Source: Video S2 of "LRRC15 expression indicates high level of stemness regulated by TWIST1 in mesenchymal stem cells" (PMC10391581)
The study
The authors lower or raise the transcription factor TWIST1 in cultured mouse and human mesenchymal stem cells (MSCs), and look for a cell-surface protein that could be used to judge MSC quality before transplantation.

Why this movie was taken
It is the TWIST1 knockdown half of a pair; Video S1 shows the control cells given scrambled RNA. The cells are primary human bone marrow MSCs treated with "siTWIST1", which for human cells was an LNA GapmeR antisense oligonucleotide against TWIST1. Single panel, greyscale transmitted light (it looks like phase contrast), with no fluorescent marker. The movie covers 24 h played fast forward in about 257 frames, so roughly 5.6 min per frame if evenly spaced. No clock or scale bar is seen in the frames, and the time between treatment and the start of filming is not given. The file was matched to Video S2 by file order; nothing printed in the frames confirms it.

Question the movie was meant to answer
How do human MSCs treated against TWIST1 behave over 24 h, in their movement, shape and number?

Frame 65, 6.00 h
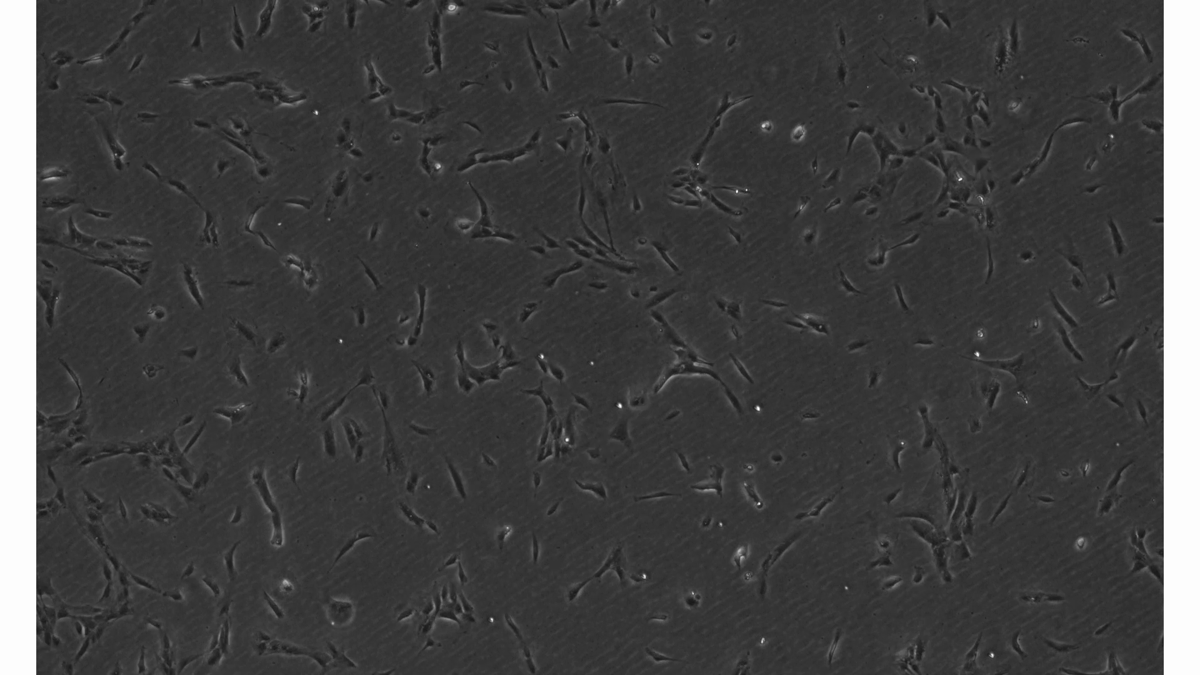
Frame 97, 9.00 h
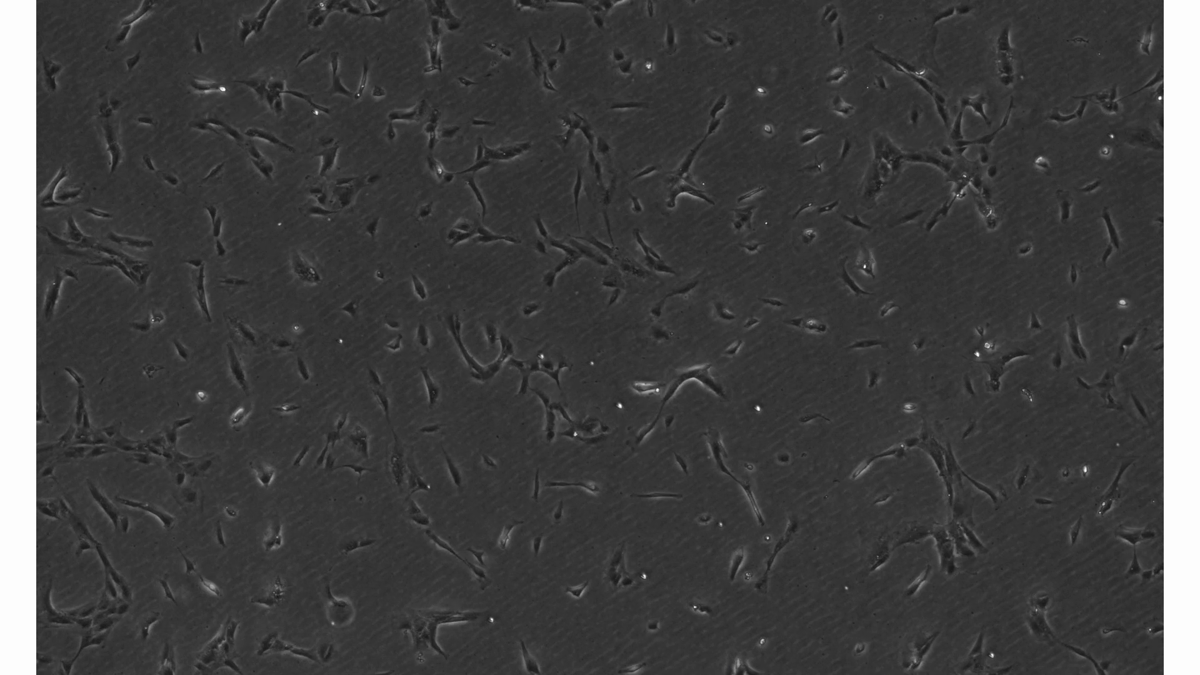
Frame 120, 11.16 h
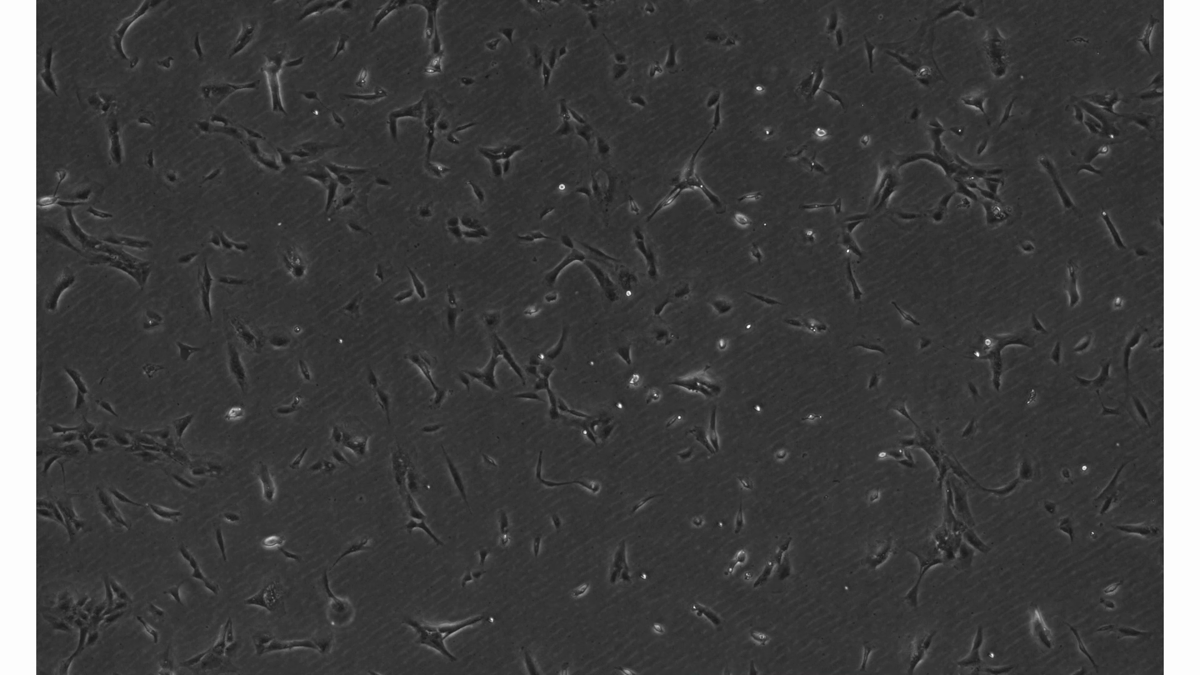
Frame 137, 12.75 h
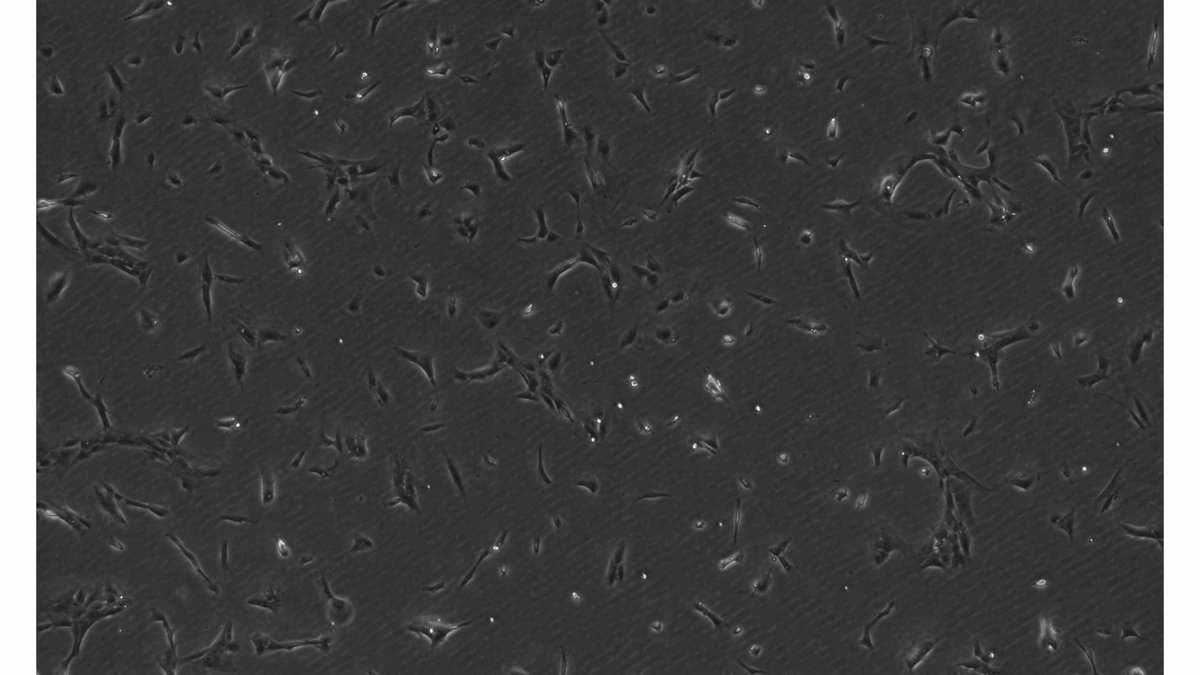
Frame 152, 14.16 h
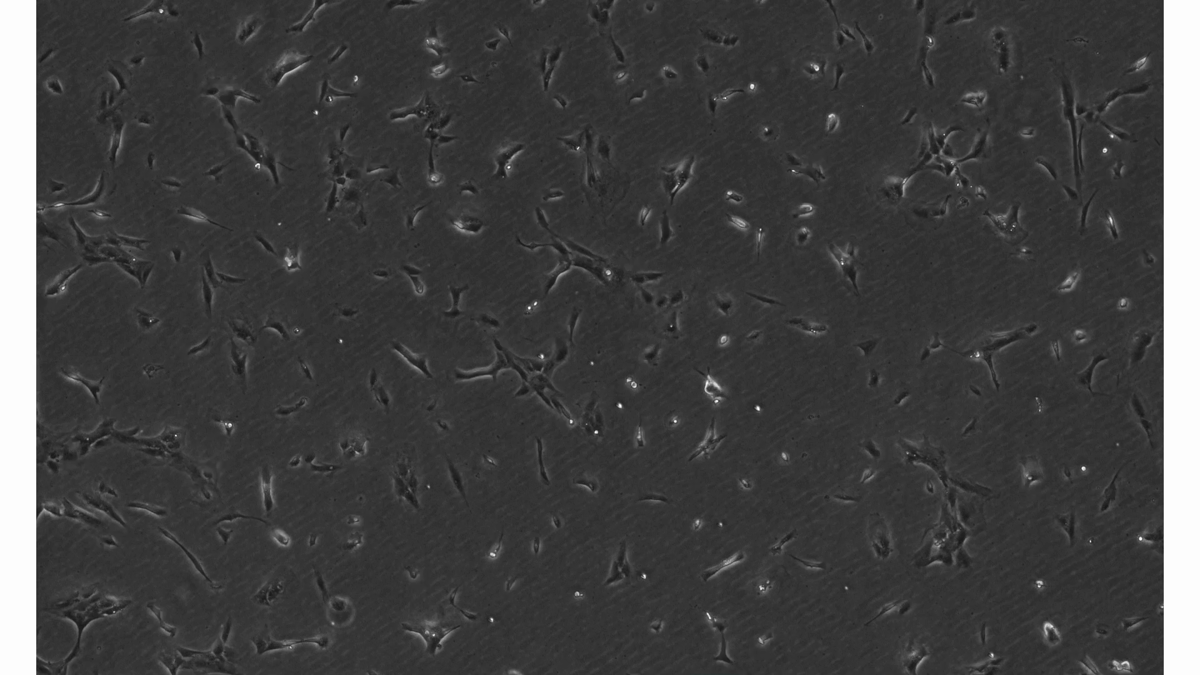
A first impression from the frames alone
Whole branched groups condense into single bright bodies, so one 'rounded body' may contain several cells. Seen: the lower-left arch shortens to a compact group by about 11.2 h and a bright, angular body by about 12 h; a bright body remains in that area to 24 h. The tailed group narrows to a bundle, becomes stubby when its tether parts near 16.4 h, and is a bright ring-like body by about 17.5 h. Some cells clearly leave, but the departures noted do not obviously account for every member. Inference: remaining cells may pile up as a small aggregate, a step toward spheroid-like condensation, or one cell may engulf another. Either makes rounding partly a multicellular process, and cell loss judged from body counts would be overstated. Phase contrast cannot resolve cells within the body.

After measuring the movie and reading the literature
A few large rounded bodies hold several cells
In one movie of stem cells treated against TWIST1, at least 4 of the 13 largest bright bodies at the end took in, touched or released a second cell, but only one is shown to be what was left when a branched cell group pulled together.

When mesenchymal stem cells treated against TWIST1 round up, is each bright body one cell? First the limits: no nuclei are labelled, there is one knockdown and one control movie, and the test that matters, whether anybody entered a body after it formed, passed in only 1 of the 2 flagged groups.

That one is the arch. It begins as about 5-7 branched cells. Members leave: an upper strand by frame 88, a lower-left cell at 97-98. The residue at 113-128 has two dark bodies with a slit between. It rounds within about 11 min at 127-129 and keeps two parts, a bright ring and a darker lobe. Some 11 h later, at 246-249, a spindle cell pulls out on a tether. At four of four thresholds the tracker finds that exit and no outside cell entering, while it catches real entries elsewhere. So the 'whole group' did not condense; a residue of two or three cells probably did.

The tailed group cannot be settled. A spindle cell vanished against its ring at 194-195 and one left at 224-232, perhaps the same cell. Its size matches one dividing control cell.

I then traced back all 13 large bodies present at the end. In 4, cells are seen meeting or separating; 6 are undecided; 1 looks single; 2 are not rounded. One of the four forms by three separate bodies converging, the opposite route to a dissolving group. Several undecided bodies bleb like dying cells. The count therefore supports 'some large bodies hold more than one cell', not 'most'.

In the control, most of 12 large bright bodies viewed re-spread or divide; 1 long-lived body has a partner cell. The arrangement is thus not unique to knockdown. Bright bodies are more numerous there (118 against 10 at the end), but the cause is untested.

Undercounting would be small, since 13 of 118 bodies are large, and nothing read says the paper's 72 h counts used such bodies. Engulfment is unsupported but not excluded. Spheroid formation is too strong; N-cadherin RNA is in fact lowered by siTwist1 (Figure S6B), which favours weak attachment to the dish over stronger cohesion, as inference.

The source paper shows the last frame in Figure 2A and does not comment on clumps in the passages read. Loosely attached MSCs clumping into spheroids and crawling out again is known (PMC6815607). What remains is a small case of a known kind.

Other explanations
1. One retracted cell per body. For: 259,651 looks like exactly this; a clean dividing control cell reached about 215 px (174,395), the same as B; the 221 px control value includes a neighbouring strand. Rounding in minutes with fibres left behind is ordinary (PMC10165398). Against: A released a spindle cell. About 12% for A, about 50% across large bodies.
2. Late division. For: a split at frame 248. Against: unequal parts, hours of composite outline, and none of the paired round daughters seen in the control at frame 213. About 5%.
3. Cell-in-cell engulfment. For: B's vanishing and emerging cell. Against: partner usually visible beside or under the ring; no vacuole outline resolvable. About 5%; not excluded by phase contrast.
4. Spheroid-like condensation. For: three bodies converge at 741,194. Against: two or three cells, members keep leaving, N-cadherin RNA down. About 8%.
5. Dying cell or debris with a motile cell beneath. For: shed bright fragments; lobed, blebbing bodies at 449,606 and 619,39; the control body fragments at 161-177. It fits alongside clumping. About 40% for the ring's state.
6. Optical overlap. Against: tether and joint retraction. Below 5%.

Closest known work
Nearest: PMC6815607 (opened at passages; a correction notice exists, not read): loosely adhering human MSCs in KSR medium migrate and aggregate into spheroids over days 1-6, and spindle cells crawl out on replating in serum. Same: weak adhesion, clumping, motile exit. Differs: medium-induced, large, days.
PMC7081039 (opened at passages): MSC spheroids about 134 um in TeSR-E8 in ordinary dishes.
PMC3422298 (opened at passages): contacts last about 600 vs 200 min on low vs high adhesive substrate, MDCK epithelial cells.
PMC10165398 (opened at passages): partial adhesion loss rounds HeLa cells in about 15 min.
PMC5505699 (abstract only): entosis in epithelial cells; not shown here.
What is left as new: only the setting, 2-3 cell residues in a TWIST1 antisense culture, clear once. Ten searches, none returning it.

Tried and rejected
Size as a cell counter: rejected; control dividing cells reach about 215 px and A shrank to 205 px before its exit. Ring look as a sign of several cells: rejected; a likely single cell becomes a ring (259,651; another by frame 122). Join/split tracking for B: too many flickers. 'Common among the largest bodies': cut from 75% to 45% after tracing all 13 gave only 4 clear. Broad counting bias: 13 of 118 compact bright bodies are 120 px or more, median 38 px, and the 118 include debris. Stronger cell-cell adhesion as cause: disfavoured by Figure S6B.

